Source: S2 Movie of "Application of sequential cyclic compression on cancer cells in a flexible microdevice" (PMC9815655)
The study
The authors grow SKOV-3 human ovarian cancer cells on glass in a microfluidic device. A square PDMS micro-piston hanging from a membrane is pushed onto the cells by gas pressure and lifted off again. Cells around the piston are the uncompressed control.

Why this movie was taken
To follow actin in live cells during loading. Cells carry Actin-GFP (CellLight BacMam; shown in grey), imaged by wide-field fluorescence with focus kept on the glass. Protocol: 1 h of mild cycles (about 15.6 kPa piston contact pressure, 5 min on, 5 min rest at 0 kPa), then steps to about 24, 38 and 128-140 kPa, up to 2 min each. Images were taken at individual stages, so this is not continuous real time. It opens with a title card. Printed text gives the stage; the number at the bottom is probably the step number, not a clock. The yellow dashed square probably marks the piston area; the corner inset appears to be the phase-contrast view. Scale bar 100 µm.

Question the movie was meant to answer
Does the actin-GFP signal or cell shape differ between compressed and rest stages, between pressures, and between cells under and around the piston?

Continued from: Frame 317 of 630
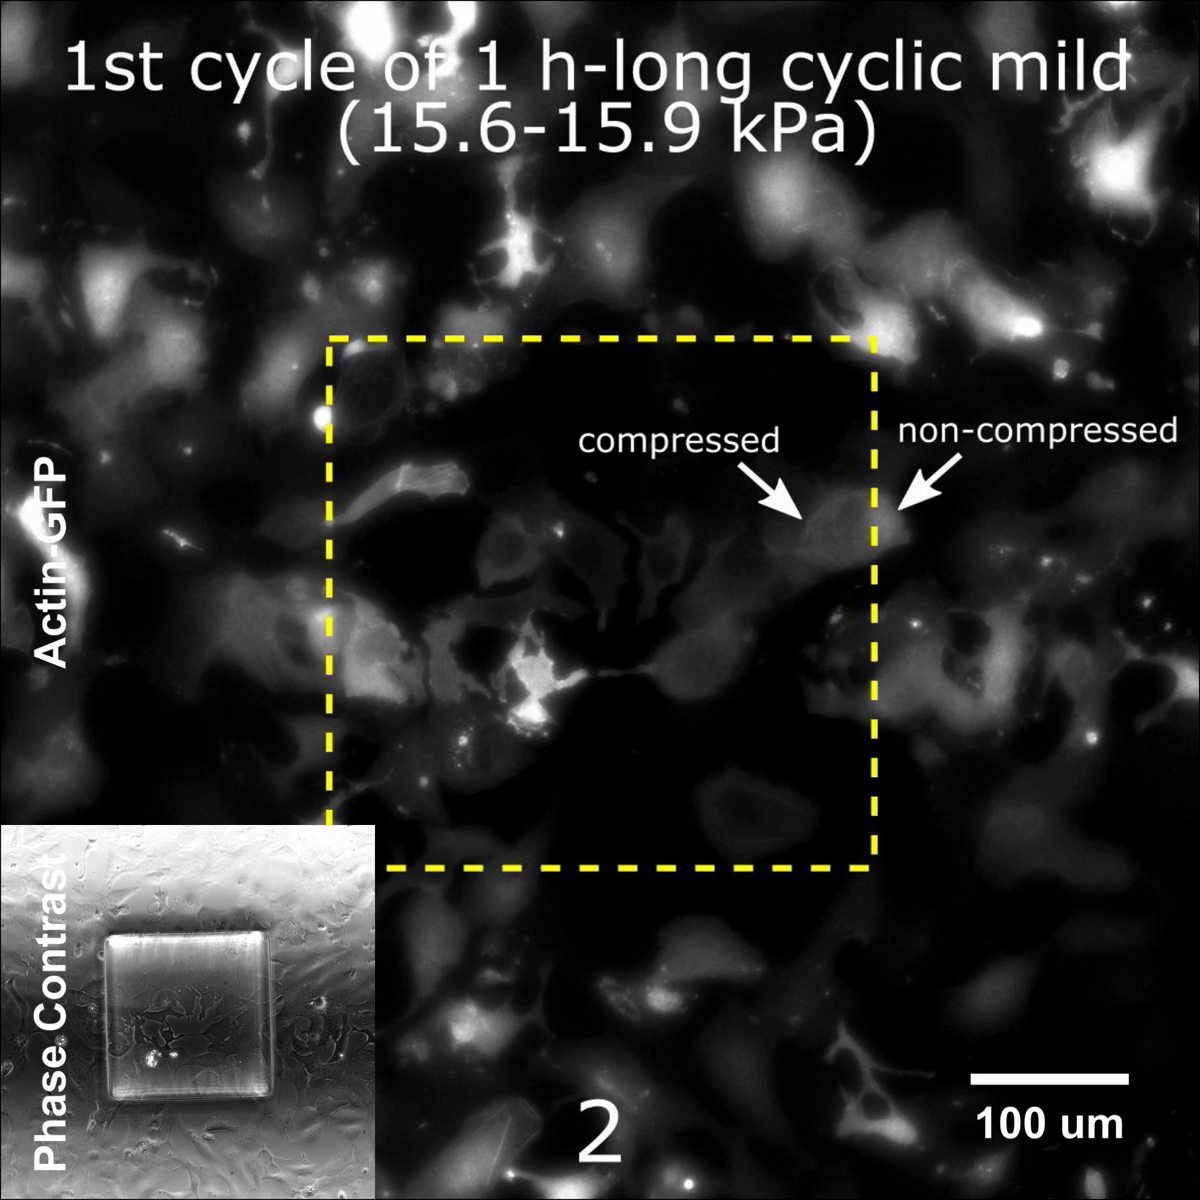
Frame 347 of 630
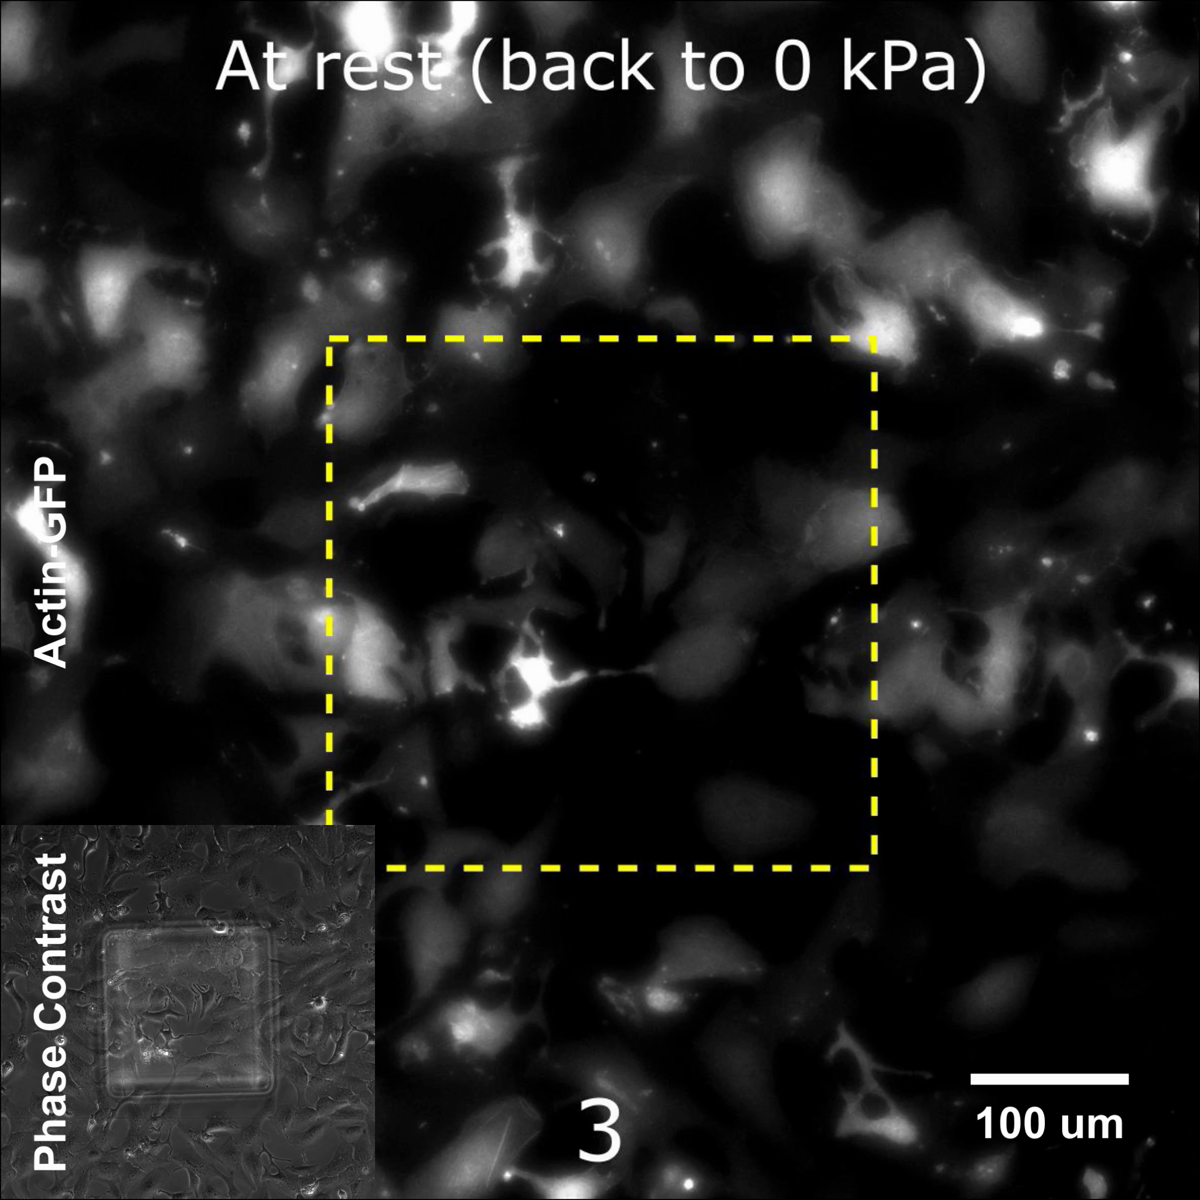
With the load off, most SKOV-3 cells under the piston recover height and shape, but the first mild squeeze already costs at least one its signal. The cell just below the branched cell still showed its outline and bright specks while pressed; on release its Actin-GFP falls to about a fifth, leaving a faint disc, and phase contrast shows a new bright clump at about the same place. Losing it at lift-off suggests a torn membrane leaking or a cell pulled away with the piston, but neither is reported directly.

Elsewhere the crisp margins soften into hazy domes and the dark centres fill in, as expected if nuclei are no longer pinched and cytoplasm flows back over them. Cortical tension and elastic filaments probably drive this recoil. At the left edge the notched lobe under the piston brightens, and its thin neighbour draws in to a narrower strip. A dim seam separates that lobe from the signal outside, so these are probably two touching cells. In the right-edge cell the loaded part is again the brighter one.

The authors' average barely recovers here, perhaps because this loss offsets the rebounds. The branched cell's arms slim down and its link survives. The compact cell's broad tail narrows to a short process with a bright tip. Recovery speed cannot be read from these stills.

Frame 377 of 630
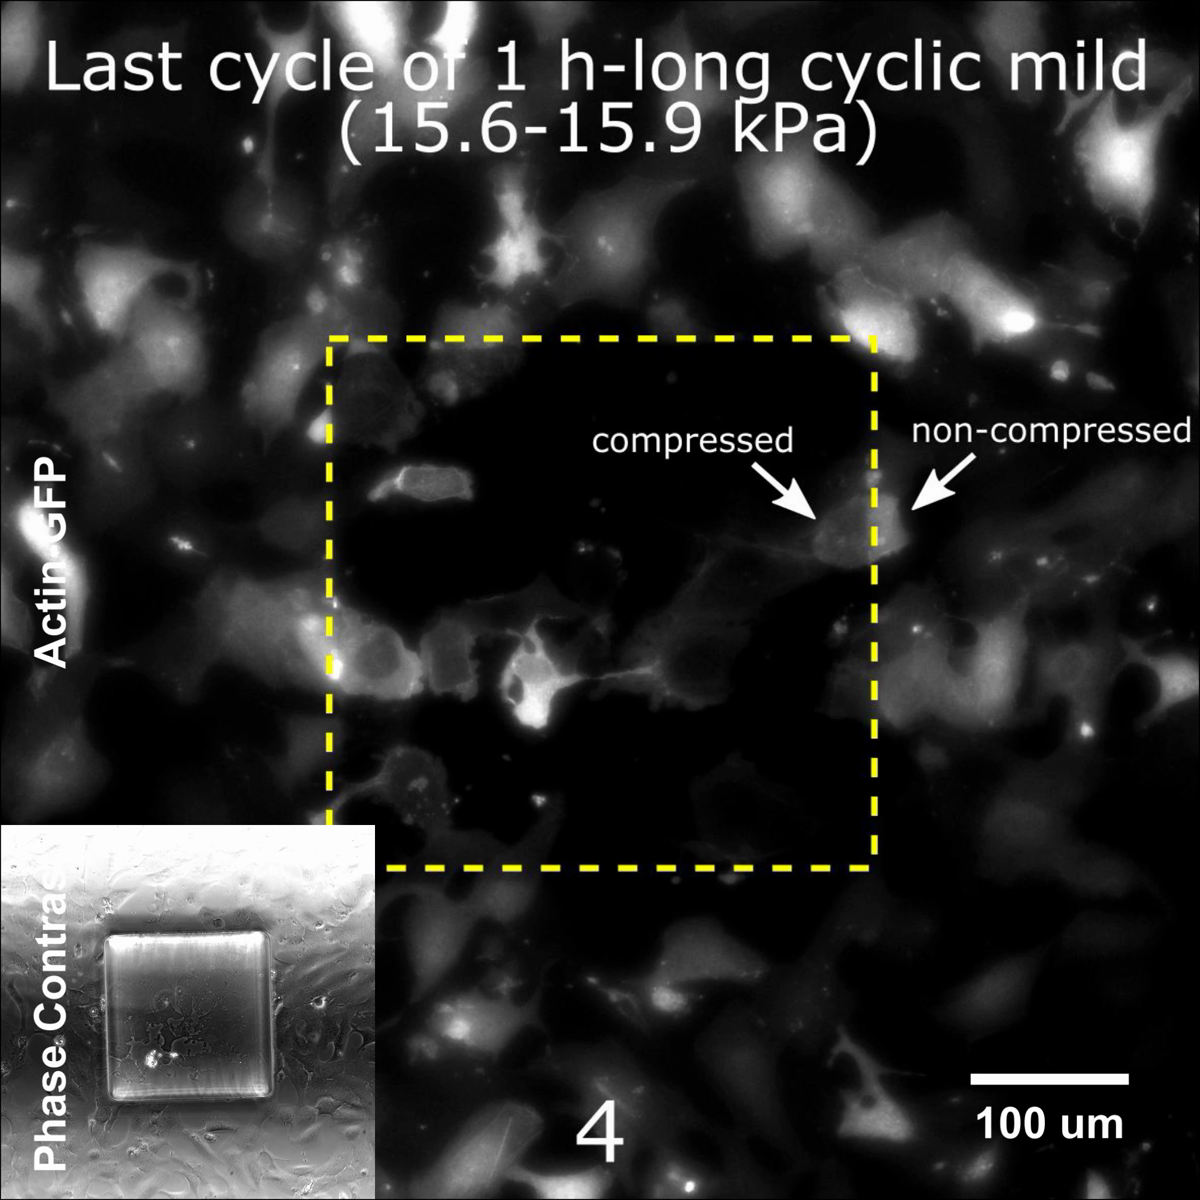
By the last mild squeeze, roughly an hour of cycling after the first, the SKOV-3 cells under the piston are flattened again. The haze collapses into thin sheets with crisp margins and dark ovals, probably pinched nuclei excluding Actin-GFP. In the cell spanning the right edge, the loaded part is only about half as bright as the free part. The free part is much brighter than at the first rest, so load probably shifts cytoplasm outward within one cell as well as thinning it. At the left edge, the lobe under the piston now merges with the signal outside; Actin-GFP rings its dark nucleus and concentrates at the border, where cytoplasm may pile up.

Some losses go beyond flattening. Three cells in the central and upper piston area, intact at the first rest and visible under the first load at the same pressure, have lost nearly all signal, leaving a few specks around one. The isolated oval cell is a faint outline. Leakage, detachment or actin loss during the hour could each explain this.

The branched cell's body is more compact yet keeps its link to its neighbour, which has spread. The compact cell's tail has shortened. Cells outside also reshape but mostly stay bright, so some remodelling is probably ordinary motility.

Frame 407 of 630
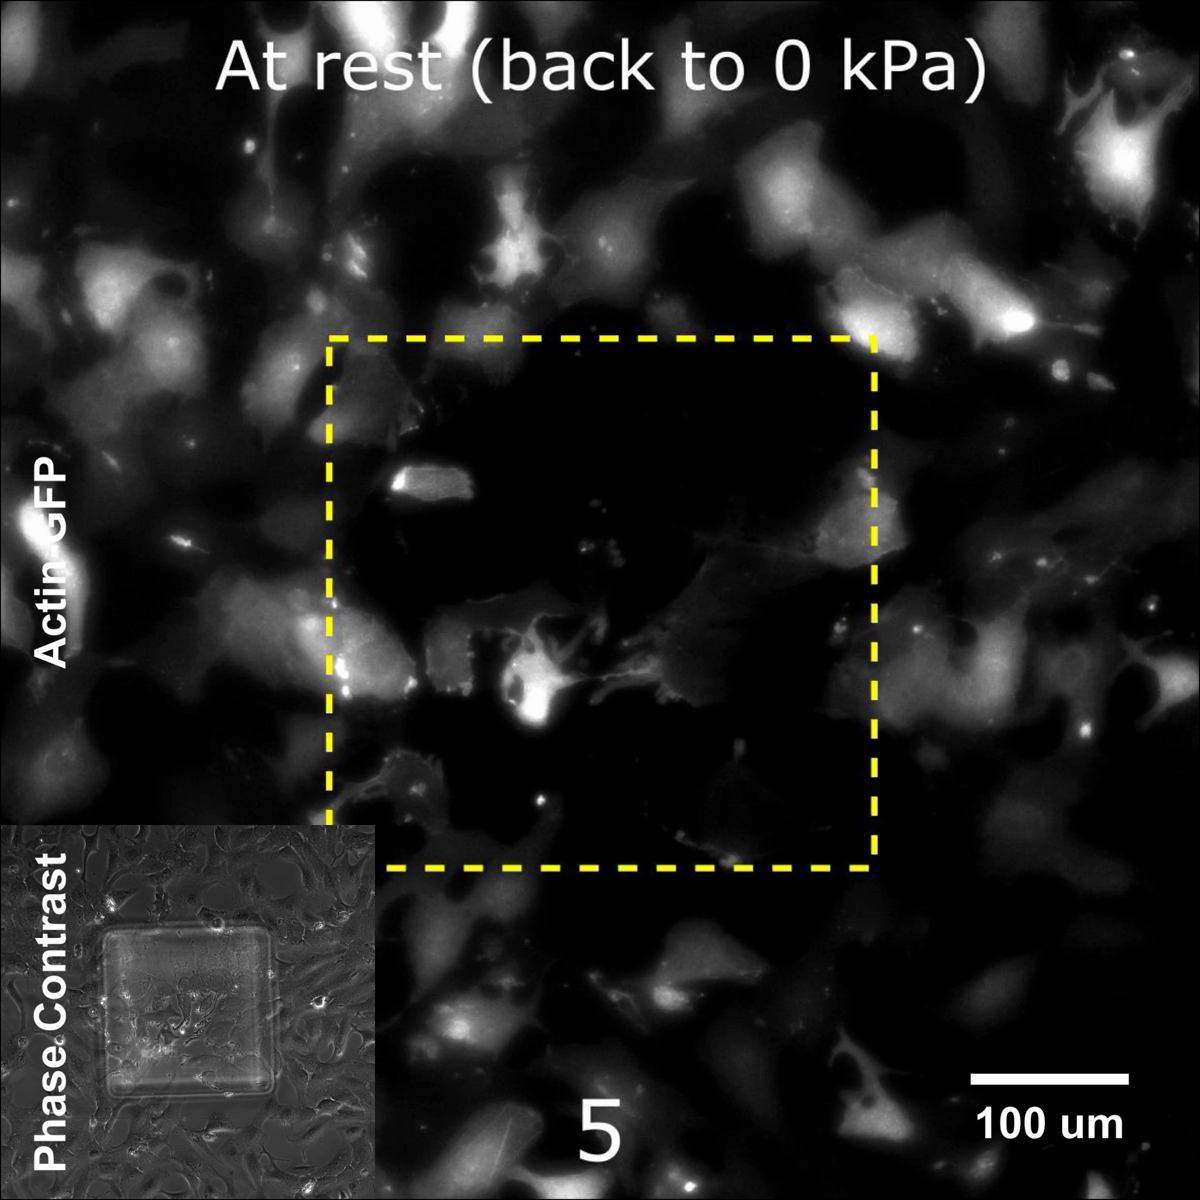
With the load off again, the SKOV-3 cells split into two groups. Cells near the piston border regain height: in the left-edge lobe the pale signal closes over the dark nucleus, and in the right-edge cell the loaded and free parts become about equally bright. That recovery is partial, because at the first rest its loaded part was clearly brighter; some cytoplasm probably stays in the free part. The cell in the corner beyond the compact cell also regains a hazy body.

The dim interior cells do not come back. The isolated oval cell remains a faint outline, with a bud at one end and bright deposits along the opposite margin, so flattening alone no longer explains its loss. Leakage, detachment of much of the cell or actin breakdown all remain possible, and phase contrast shows more bright, clumped material under the piston, consistent with injury.

Survivors pull in their edges. The compact cell's tail shortens into a bright end, bright spots dot the margin of the strip beside the left-edge lobe, and the branched cell's straight link gives way to short, frayed processes, probably retraction fibres and actin-rich tips. Whether the link still holds is unclear. Cells outside barely change.

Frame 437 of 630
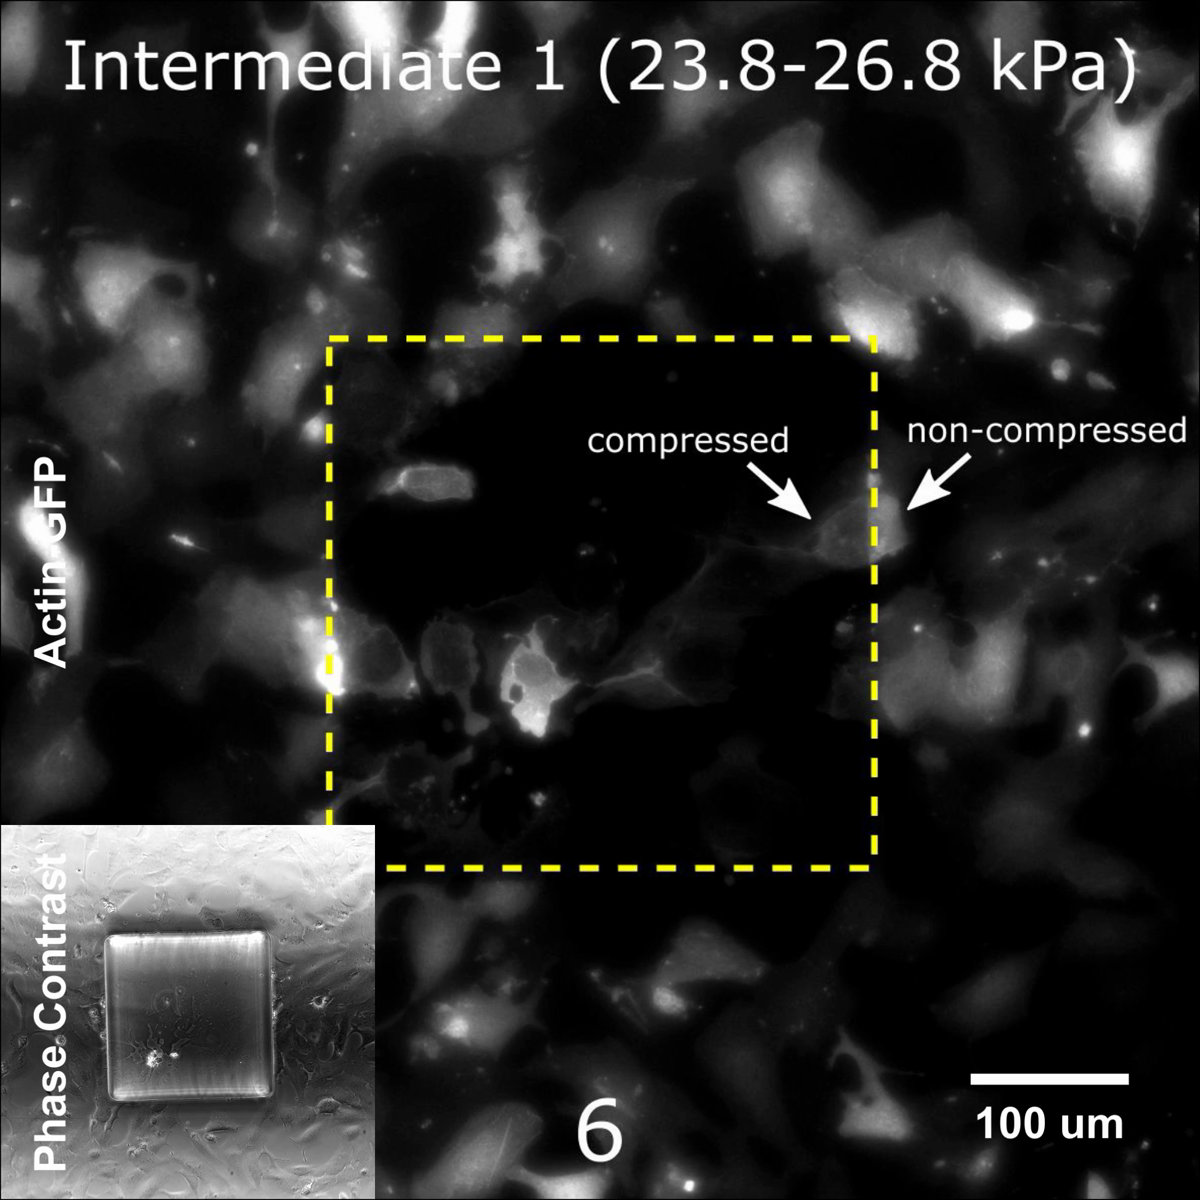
At 23.8-26.8 kPa, the SKOV-3 cells flatten again and several lose their smooth outlines. The labelled right-edge cell splits sharply at the piston border: its loaded half, with a darkened nuclear area and thin rim, dims while its free half brightens to about twice its level, probably because cytoplasm is pushed across the border as well as thinned.

In the left-edge lobe the loaded area dims around a dark nucleus as its bright spots give way to one intense mass at the border, probably squeezed cytoplasm and crumpled cortex rather than new polymerisation. The strip beside it pushes out a narrow stalk with a rounded end, a bleb-like escape of cytoplasm toward the piston centre. The cell in the corner beyond the compact cell thins to a faint sheet, much as under the last mild load, so it is not yet clearly lost. In the opposite lower corner, the speckled cell dims around its nucleus, the sheet below it opens into holes, and small rounded bodies appear that could be blebs or fragments.

The branched cell spreads into a dimmer, holed sheet, but its neighbour again extends a continuous process toward it, so the link may have survived. Outside cells barely change. Thinning and loss cannot be told apart while the cells are pressed.

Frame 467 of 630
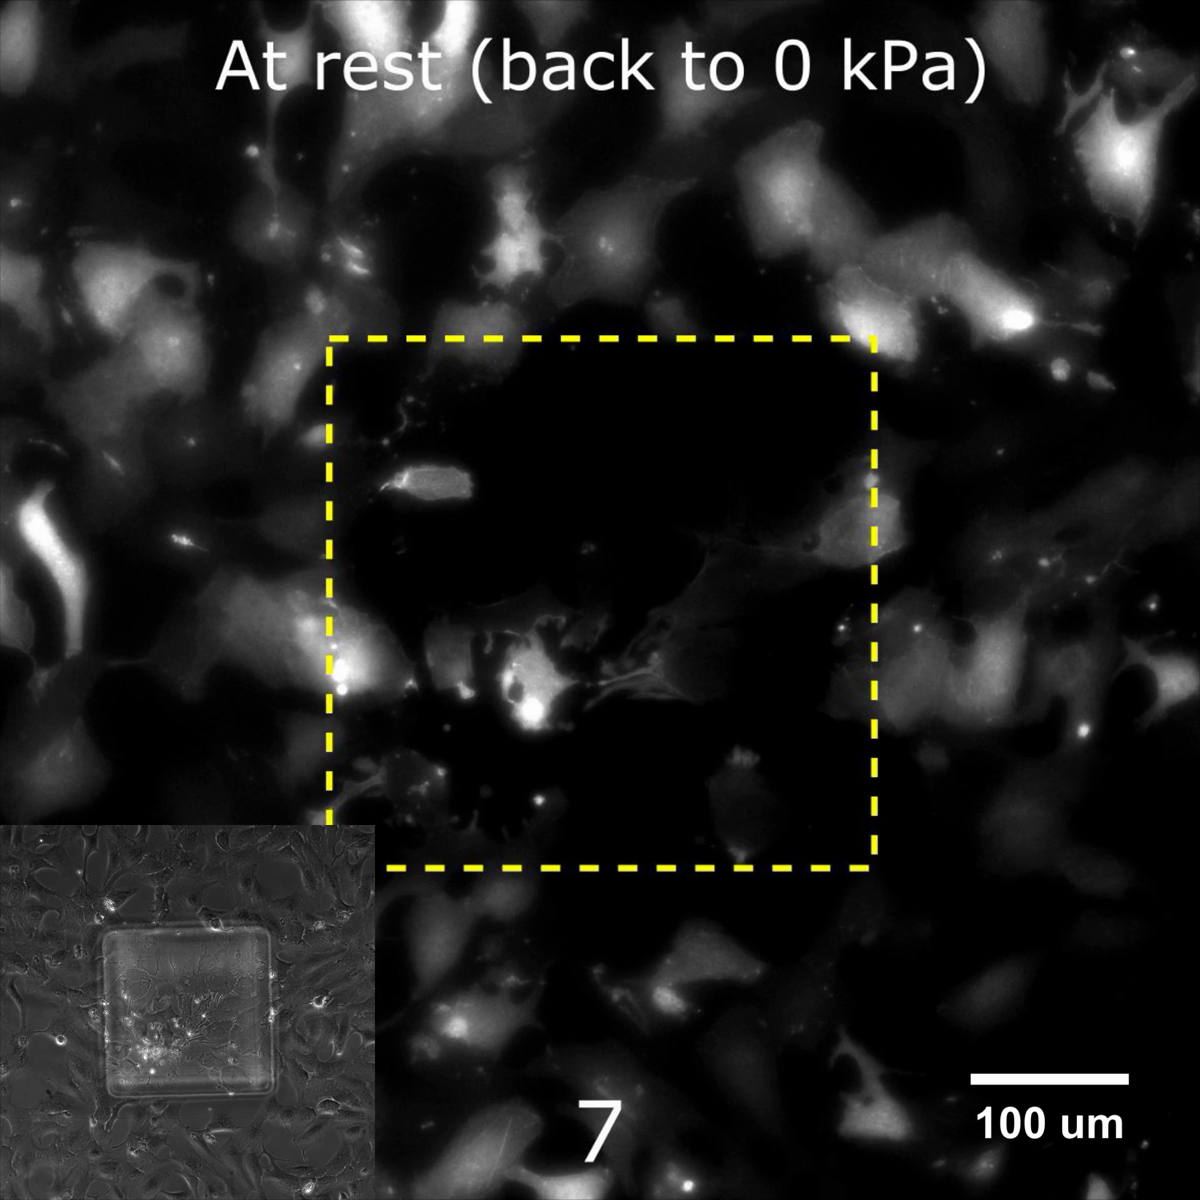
The SKOV-3 cells sort further into those that recover and those that do not. In the left-edge lobe, Actin-GFP again covers the dark nucleus, and the intense border mass spreads into a broad glow just beneath the piston with a few bright bodies, supporting displaced material over new polymerisation. In the right-edge cell the loaded half brightens but stays dimmer than the free half, whereas the two were about equal at the previous rest, so its recovery is fading. These rebounds fit the authors' partial rise of about 0.1.

The cell in the corner beyond the compact cell is lost on release: a sheet under load, it now leaves only beaded threads, probably torn or retracted remnants. The isolated oval cell does the opposite. It draws in to a narrower body, brighter than it was under load, with bright tufts at both ends, perhaps actin at remaining adhesions; it is still attached and keeps some Actin-GFP.

The strip's stalk pulls back to a bright knob. The branched cell contracts into a brighter, still-holed body with a dense end, and its neighbour's process frays into several strands, as at the previous rest. Bright clumps under the piston increase, consistent with injury, though rupture and detachment remain inseparable.

